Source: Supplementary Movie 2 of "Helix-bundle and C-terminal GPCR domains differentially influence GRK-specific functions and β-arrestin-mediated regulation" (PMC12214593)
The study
The authors swap the C-terminal tails of two receptors, the β2 adrenergic receptor (b2AR) and the vasopressin receptor 2 (V2R). They test how the transmembrane helix-bundle and the C-terminus each affect phosphorylation by GPCR kinases (GRKs), β-arrestin binding and shape, ERK1/2 signalling and receptor trafficking.

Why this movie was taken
It is one of four representative live movies, one per receptor variant. It shows HEK293 Control cells (unaltered GRK expression) transfected with V2b2-CFP (blue; V2R helix-bundle with b2AR C-terminus), β-arrestin2-YFP (green) and Rab5-mCherry (red; early endosome marker). The agonist [Arg8]-vasopressin (AVP, 0.1 µM) is added at 0 s. Single merged panel, laser scanning confocal, 63x water objective, one image every 30 s; the printed clock runs from -90 s to 810 s. Scale bar 10 µm.

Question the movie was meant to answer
Where are the receptor, β-arrestin2 and the Rab5 marker before and after agonist, and does the distribution or overlap of any of them change over time?

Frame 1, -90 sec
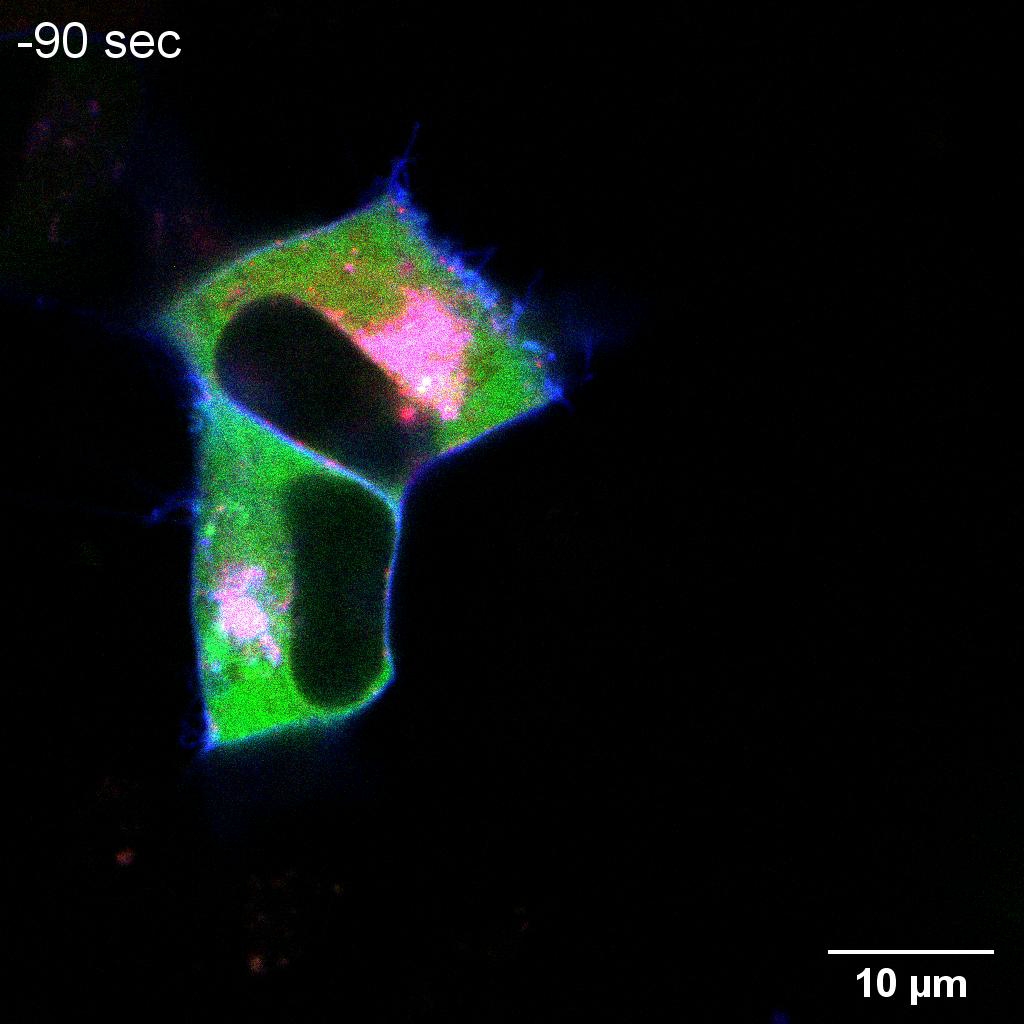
Two neighbouring HEK293 cells are at rest, with the receptor in place and most of the β-arrestin2 still waiting in the cytosol. V2b2-CFP outlines the plasma membrane and fills fine filopodia and ruffles at the free edges, where it can meet extracellular AVP. β-arrestin2-YFP spreads through the cytoplasm but is nearly absent from both nuclei, as expected from its known nuclear export signal. No row of arrestin puncta marks the membrane. A few arrestin-rich spots already exist, however, beside the upper cell's perinuclear cluster and inside the lower cell's free side, so arrestin seen later at those places need not be a response to AVP.

Rab5-mCherry labels small puncta, probably early endosomes, in the cytoplasm, along the cell-cell contact and at the lower cell's nucleus-side edge, and a large cluster beside each nucleus. Receptor signal overlaps this cluster before any agonist, so it could be newly made receptor in the Golgi region, constitutively internalised receptor, or an effect of overexpression. Later overlap there cannot by itself prove agonist-driven uptake.

Normally, AVP activates the V2R helix-bundle, GRKs phosphorylate the receptor, and arrestin binds and promotes clathrin-mediated endocytosis. In other work, the V2R tail holds arrestin through to endosomes, whereas b2AR binds it only transiently (PMC10586804). This chimera therefore asks whether the V2R core, carrying the b2AR tail, recruits arrestin and keeps it during internalisation.

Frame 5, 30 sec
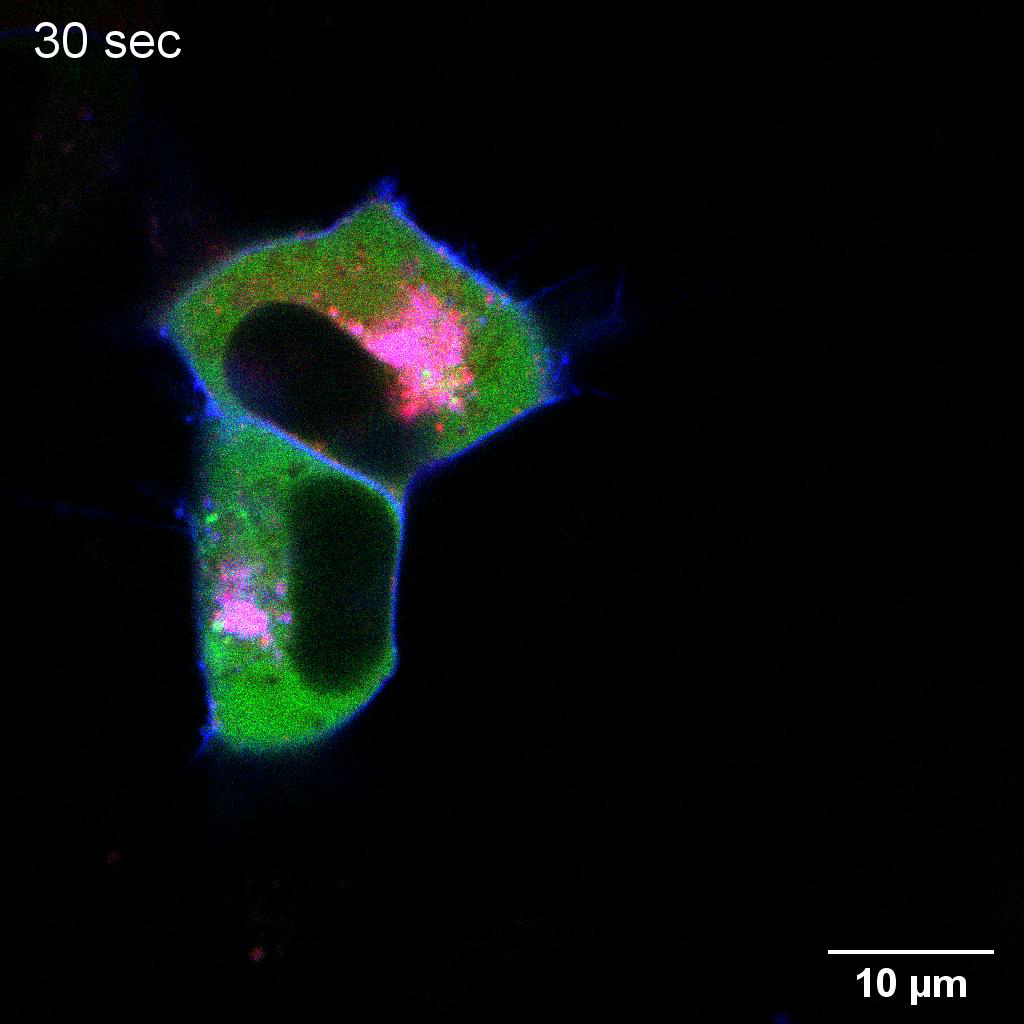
The receptor has had only about 30 s of AVP, and β-arrestin2 has not clearly moved to it. β-arrestin2-YFP still fills the cytosol and stays out of both nuclei, with no sharp rim or new puncta along the V2b2-CFP membrane. The few arrestin-bright spots near the lower cell's free side were already there before AVP. G protein signalling can begin within seconds, but arrestin must usually wait for GRKs to phosphorylate enough tails, so any early binding is probably too sparse to see over the cytosolic pool.

Both cells kept their outline and protein distribution up to 0 s, then changed in one step. The upper cell's ruffled edge became smoother, the lower cell's free end rounded out, and the perinuclear Rab5 and receptor clusters look more broken up. Receptor-driven cytoskeletal change is possible, but a small focus shift during AVP addition would explain all three, so the altered clusters are not evidence of endocytosis.

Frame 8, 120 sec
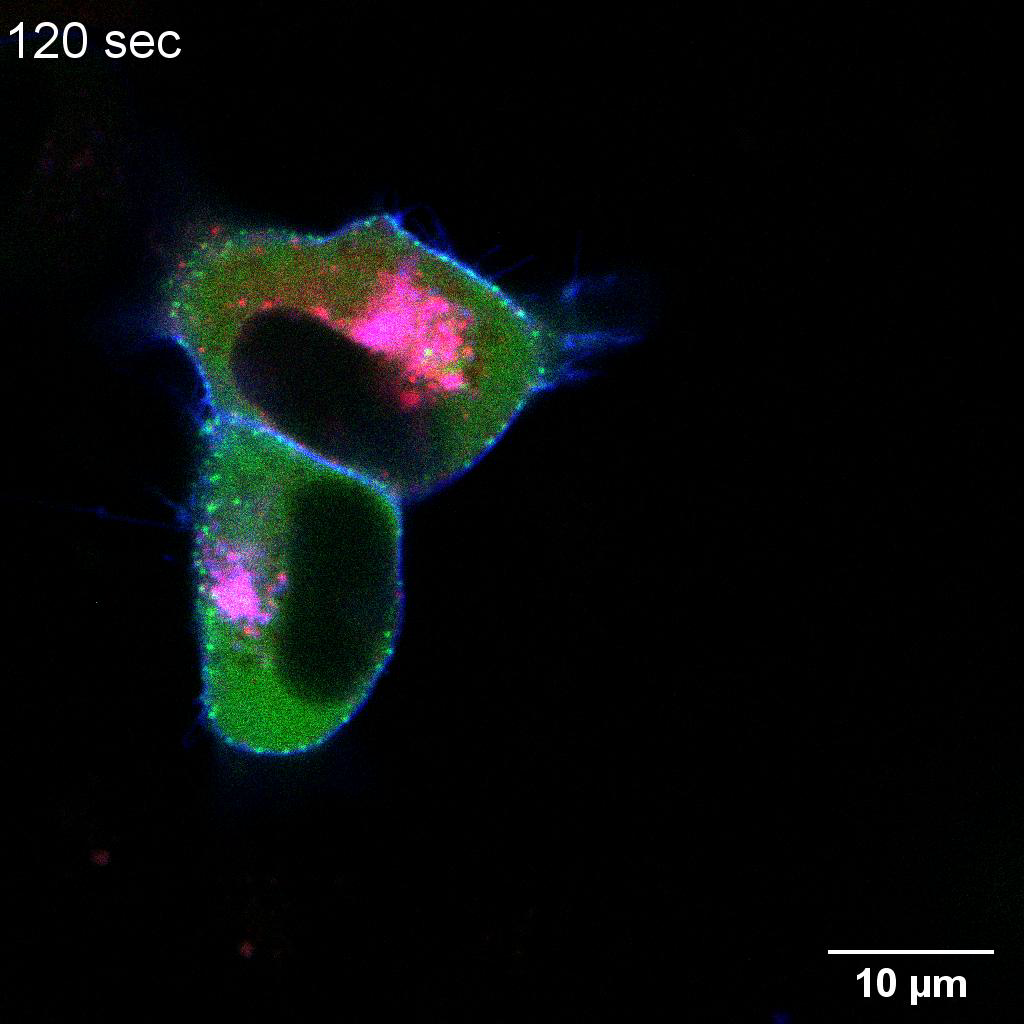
Β-Arrestin2 is now being recruited to the plasma membrane, so AVP has activated the V2R helix-bundle and the b2AR tail does not prevent arrestin engagement. Faint β-arrestin2-YFP spots appear along the free edges at about 60 s, are distinct by 90 s and line much of both cells by 120 s, including the lower cell's nucleus-side edge. The delay fits GRKs needing time to phosphorylate the tails.

Arrestin gathers in discrete puncta rather than an even rim, while V2b2-CFP remains more continuous along the membrane and in the filopodia. The puncta are probably clathrin-coated structures, since arrestin is known to bind clathrin and AP2, but no clathrin marker confirms this. Most arrestin remains cytosolic, so only a fraction has been recruited.

Internalisation is not yet evident: the Rab5-mCherry clusters persist, and most arrestin puncta lack clear Rab5 signal. Spots slightly inside the edge could be young vesicles or sloping membrane. Puncta are less distinct at the cell-cell contact, perhaps because AVP access is limited or the doubled membrane signal masks them.

The upper cell's pointed apex draws back gradually, by about 2 µm since AVP, so its shape is changing beyond the single step at addition. Receptor-driven actin remodelling or slow focus drift could each do this.

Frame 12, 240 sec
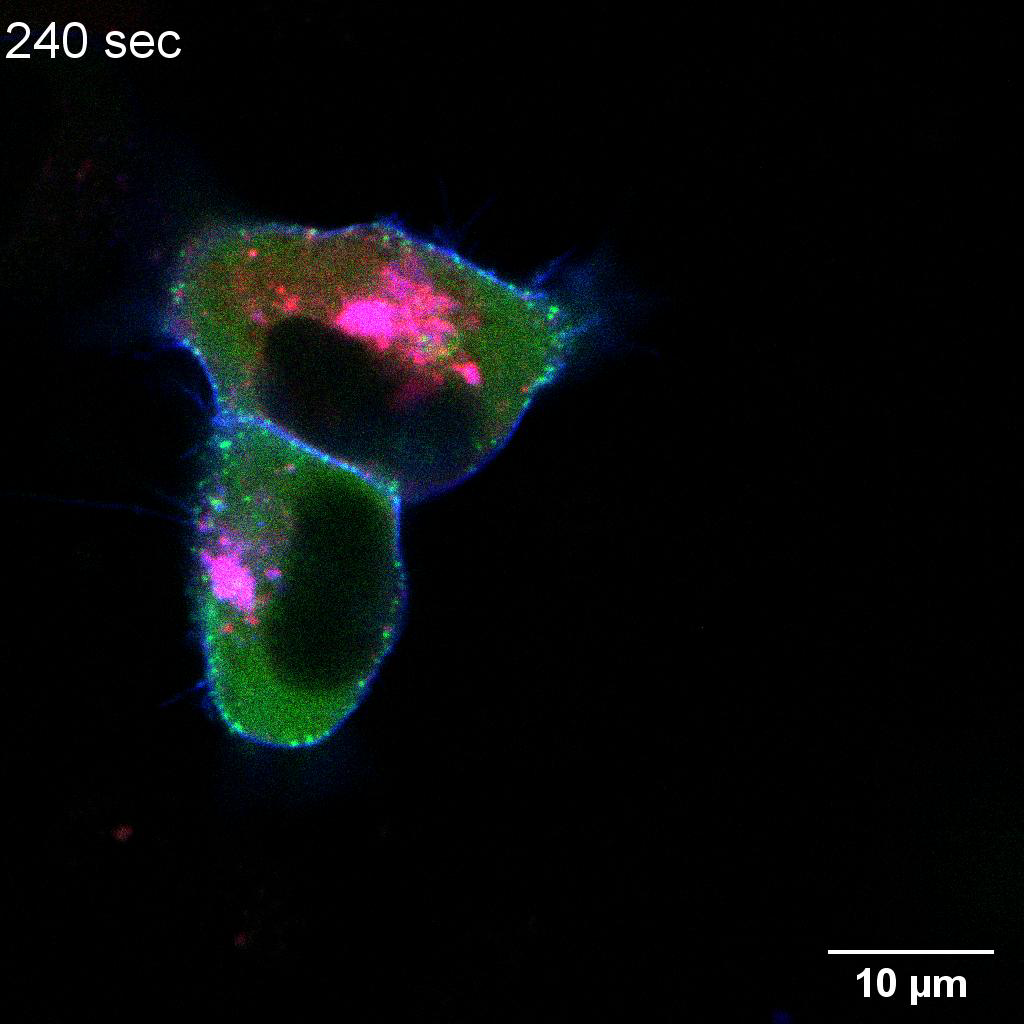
Β-Arrestin2 stays engaged with the receptor at the plasma membrane, and the response is now shifting from recruitment towards probable early uptake. The arrestin puncta persist along the free edges and become bolder at the upper cell's tip and the lower cell's rounded end, probably as receptor–arrestin complexes collect in clathrin-coated structures. At this frame rate, individual long-lived puncta cannot be told from continual replacement.

In the lower cell, small spots carrying receptor, some with arrestin, become clearer between the free edge and the perinuclear cluster, mainly from 210 s. These could be newly internalised vesicles, although sloping membrane could also explain the outermost ones. Faint beading along the cell–cell contact suggests that arrestin is recruited there too.

Rab5 has not taken over these sites: most arrestin puncta still lack it. The exceptions are an occasional mixed spot near the upper cell's edge and a few Rab5 spots between the lower cell's perinuclear cluster and its rounded end, which look paler with arrestin from 150–210 s. They could be arrestin on endosomes or overlap with surrounding cytosol. The Rab5–receptor clusters rearrange but remain, while V2b2-CFP still lines the membrane and much arrestin stays cytosolic, so any uptake is partial.

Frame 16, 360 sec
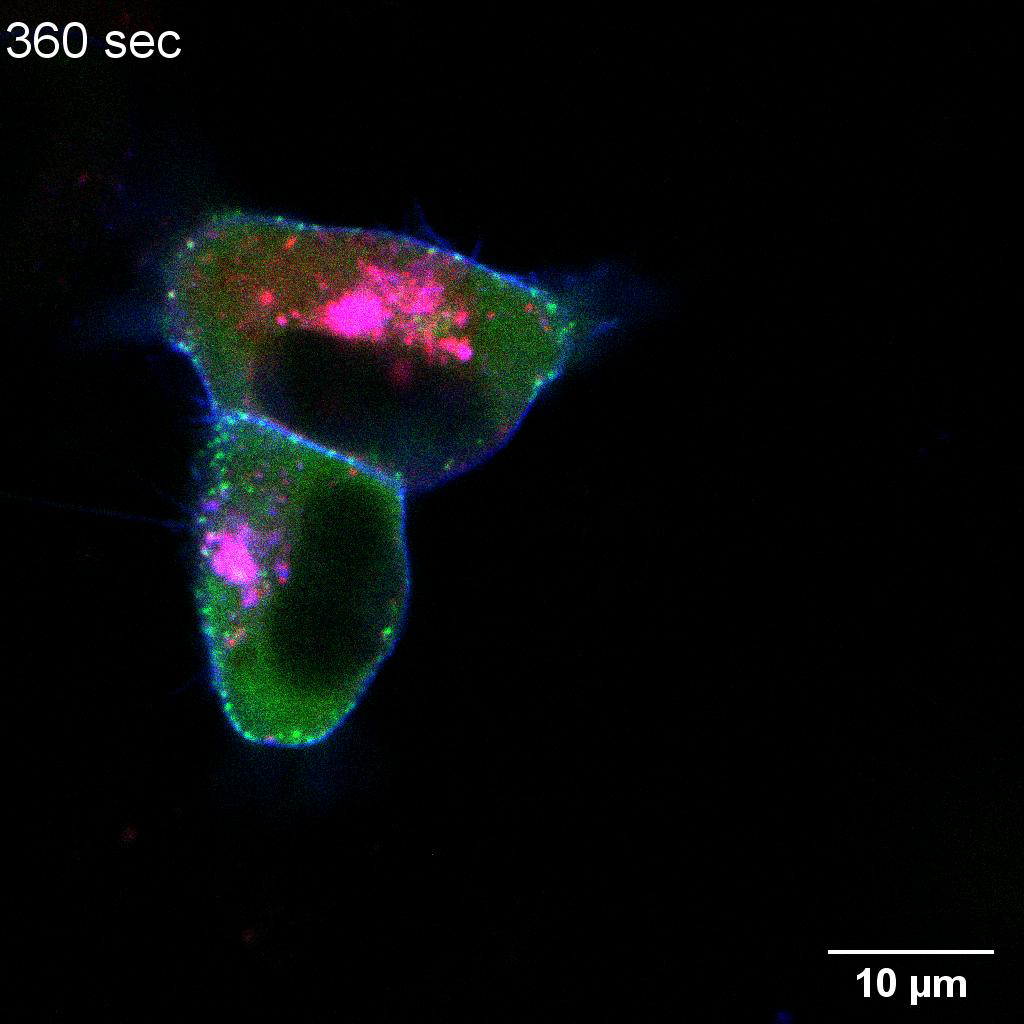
The receptor now seems to be reaching internal vesicles, while β-arrestin2 stays mostly at the surface. In the lower cell, small spots carrying V2b2-CFP, many with some Rab5-mCherry, gradually become more numerous between the perinuclear cluster and the cell–cell contact, and are clearest at 360 s. Most carry little obvious arrestin. Receptor may therefore be entering early endosomes after shedding arrestin, as the b2AR tail would predict, but these spots are dim, and constitutive traffic or vesicles leaving the existing cluster could also produce them.

β-Arrestin2 puncta still line the free edges, so recruitment continues at the membrane six minutes after AVP, and beading along the contact is somewhat clearer. The rows of arrestin spots inside the lower cell's free side may still be sloping membrane. A few pale spots combine arrestin and Rab5, at the upper cell's edge and in the small group between the lower cell's perinuclear cluster and its rounded end. They may be brief overlap during vesicle handover, or arrestin still on some endosomes, but most puncta lack Rab5. The surface receptor outline persists, so any uptake remains partial.

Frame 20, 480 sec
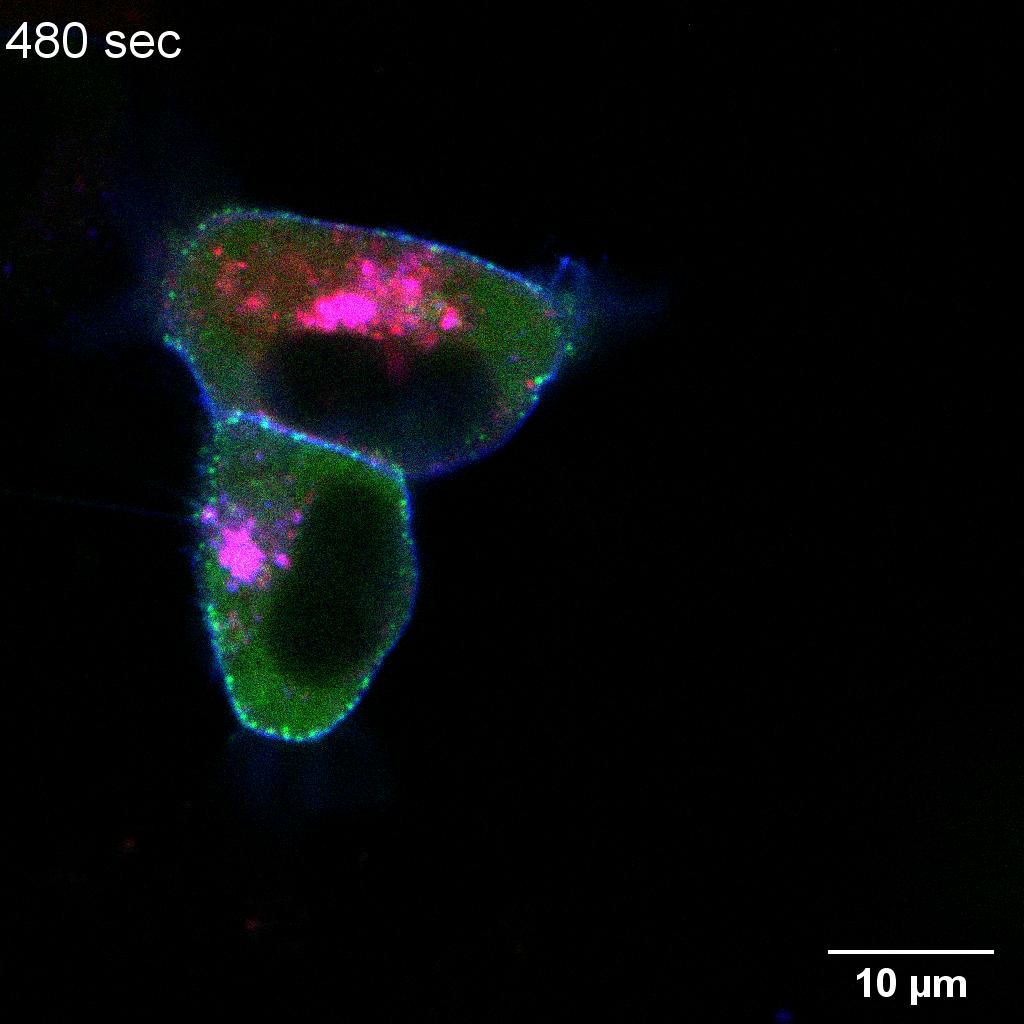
The system is in a sustained surface phase: β-arrestin2 keeps engaging receptor at the plasma membrane eight minutes after AVP, with no general build-up in early endosomes. β-Arrestin2-YFP puncta now line the lower cell's rounded end more evenly, persist along its nucleus-side edge, and show more clearly as beads along the cell–cell contact. AVP therefore probably reaches that contact too. The extra rows inside the lower cell's opposite edge thin towards a single line without a matching gain deeper inside, which favours sloping membrane over arrestin-carrying endosomes there. A small group of Rab5 spots between the perinuclear cluster and the rounded end still looks paler with arrestin at 420–480 s, so limited transfer is not excluded.

In the lower cell, receptor- and Rab5-bearing spots line up from the perinuclear cluster towards the nucleus at 420–450 s, then separate by 480 s. This could be a short endosomal tubule or vesicles moving along microtubules. Such spots have not steadily accumulated since 360 s, weakening the earlier hint of growing uptake. At the upper cell's edge, the Rab5 spot that met an arrestin punctum at about 360 s now sits beside it, its centre about 0.6 µm away at 450–480 s, without merging, so handover is unproven.

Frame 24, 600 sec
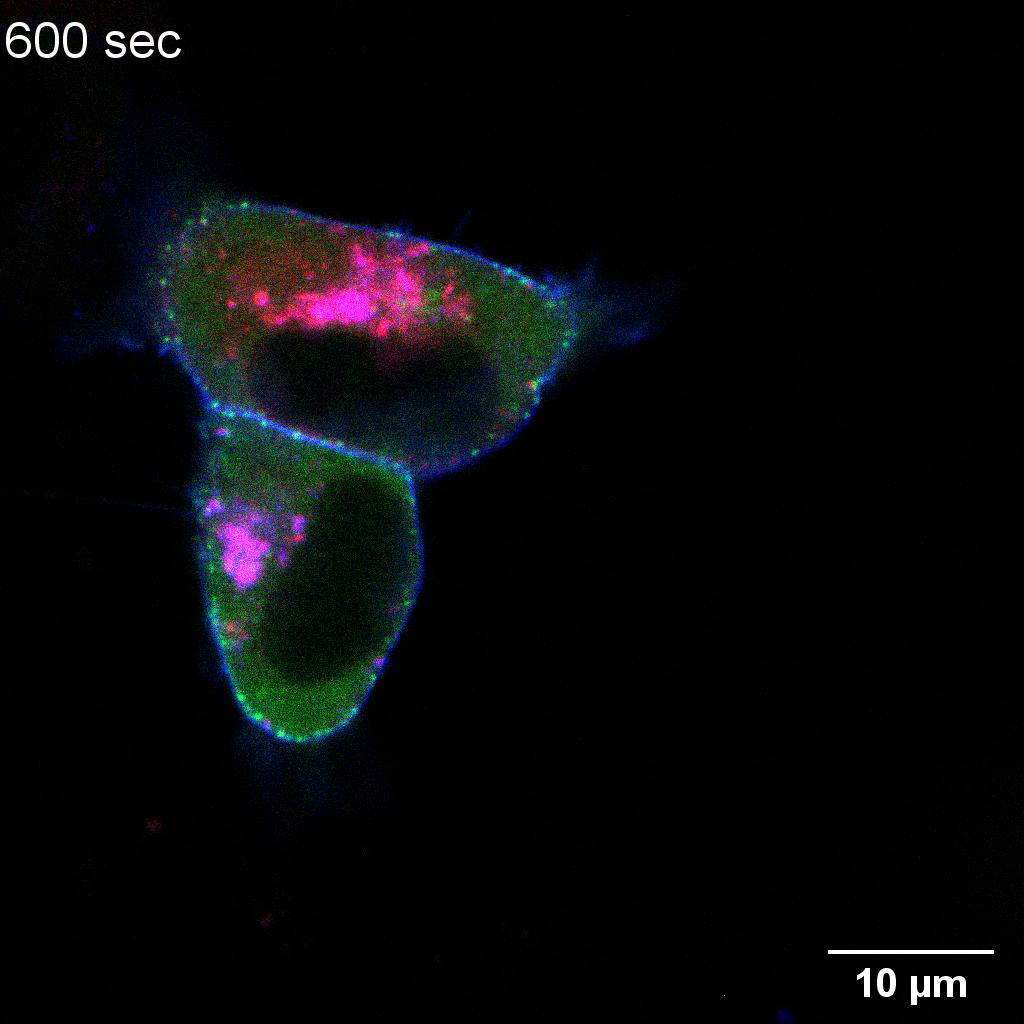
Β-Arrestin2 remains at the plasma membrane ten minutes after AVP, while receptor now appears with Rab5 in small structures just beneath it. In the lower cell, spots carrying both V2b2-CFP and Rab5-mCherry are visible near the cell–cell contact from 540 s. Another sits by the nucleus-side edge, clearest at 570–600 s. Lying away from the perinuclear cluster and lacking obvious arrestin, they fit receptor entering early endosomes after releasing arrestin, probably because the b2AR tail holds it weakly. They are few, however, Rab5 spots lay along both membranes before AVP, and constitutive traffic could also supply them.

A small Rab5 group between the lower cell's perinuclear cluster and its rounded end looks different: at 540–600 s it mixes with paler, arrestin-containing signal. This could be arrestin on a few endosomes or overlap with cytosol and nearby surface puncta.

Arrestin puncta look somewhat sparser along the upper cell's long free edge at 600 s, but bleaching or focus could contribute. At that cell's other edge, the Rab5 spot closes on the arrestin punctum, from about 0.6 µm at 480 s to 0.25 µm at 600 s. The two now overlap within the microscope's resolution, so a docked endosome or a slow handover are both possible. The lower cell's perinuclear cluster loosens into lobes, probably through membrane rearrangement.

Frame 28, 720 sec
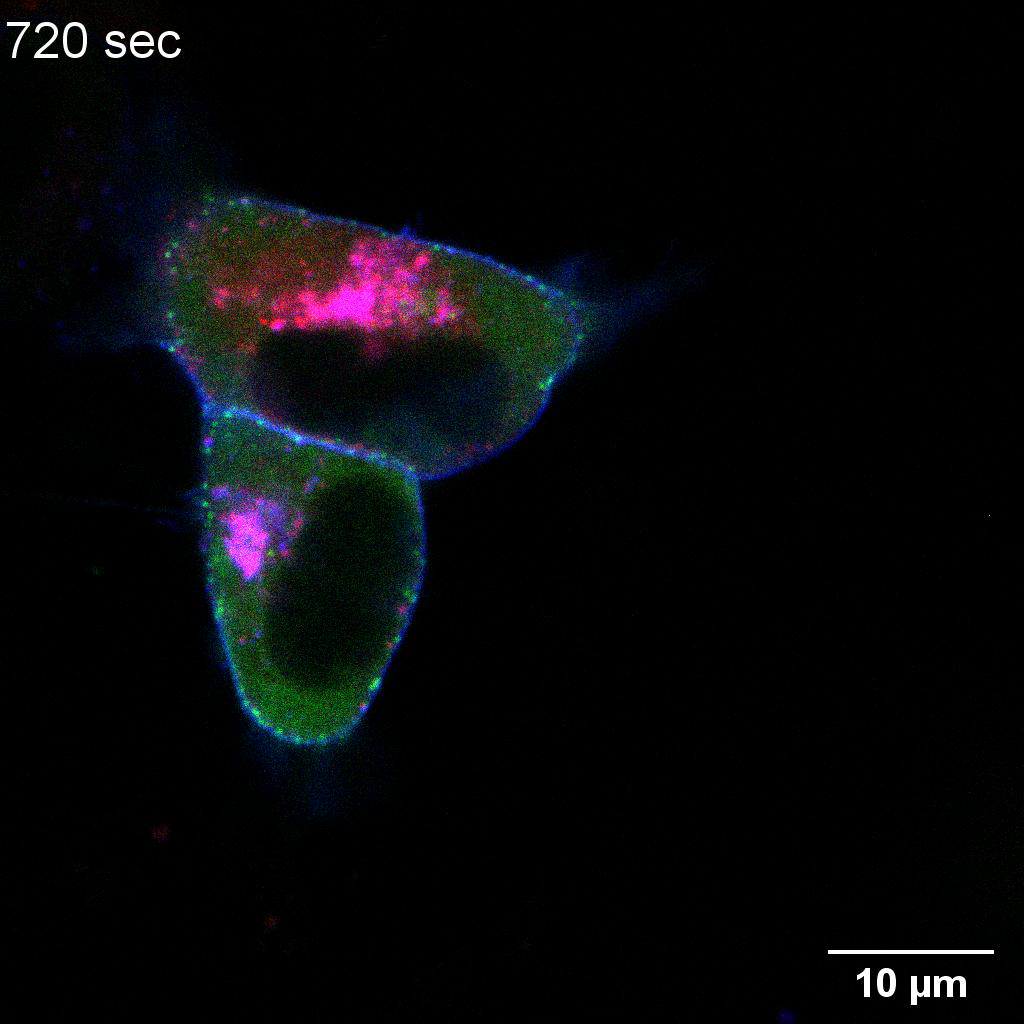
Β-Arrestin2 is still engaging receptor at the plasma membrane after twelve minutes of AVP, with no general transfer to endosomes. Its puncta stand out beside the lower cell's nucleus, still line the rounded end and cell-cell contact, and are again plentiful along the upper cell's long free edge, so recruitment is not ending. The pale Rab5 group between the lower cell's perinuclear cluster and its rounded end, still visible at 630 s, largely disappears by 660–720 s, so any arrestin there did not build up.

Beneath the surface, the endosomes are mobile. In the lower cell, spots carrying V2b2-CFP and some Rab5-mCherry string out along the nucleus towards the contact at 660-690 s, then thin out by 720 s, a second such alignment that suggests a microtubule track or short-lived tubule. Its direction of traffic is unresolved. A few Rab5-bearing spots also lie near arrestin puncta at the nucleus-side edge, but adjacency does not show handover.

The Rab5 spot overlapping arrestin at the upper cell's edge fades after 630 s, with only dim signal at 690 s, while arrestin puncta remain there. That endosome may have moved away, leaving the surface arrestin behind, or left the focal plane.

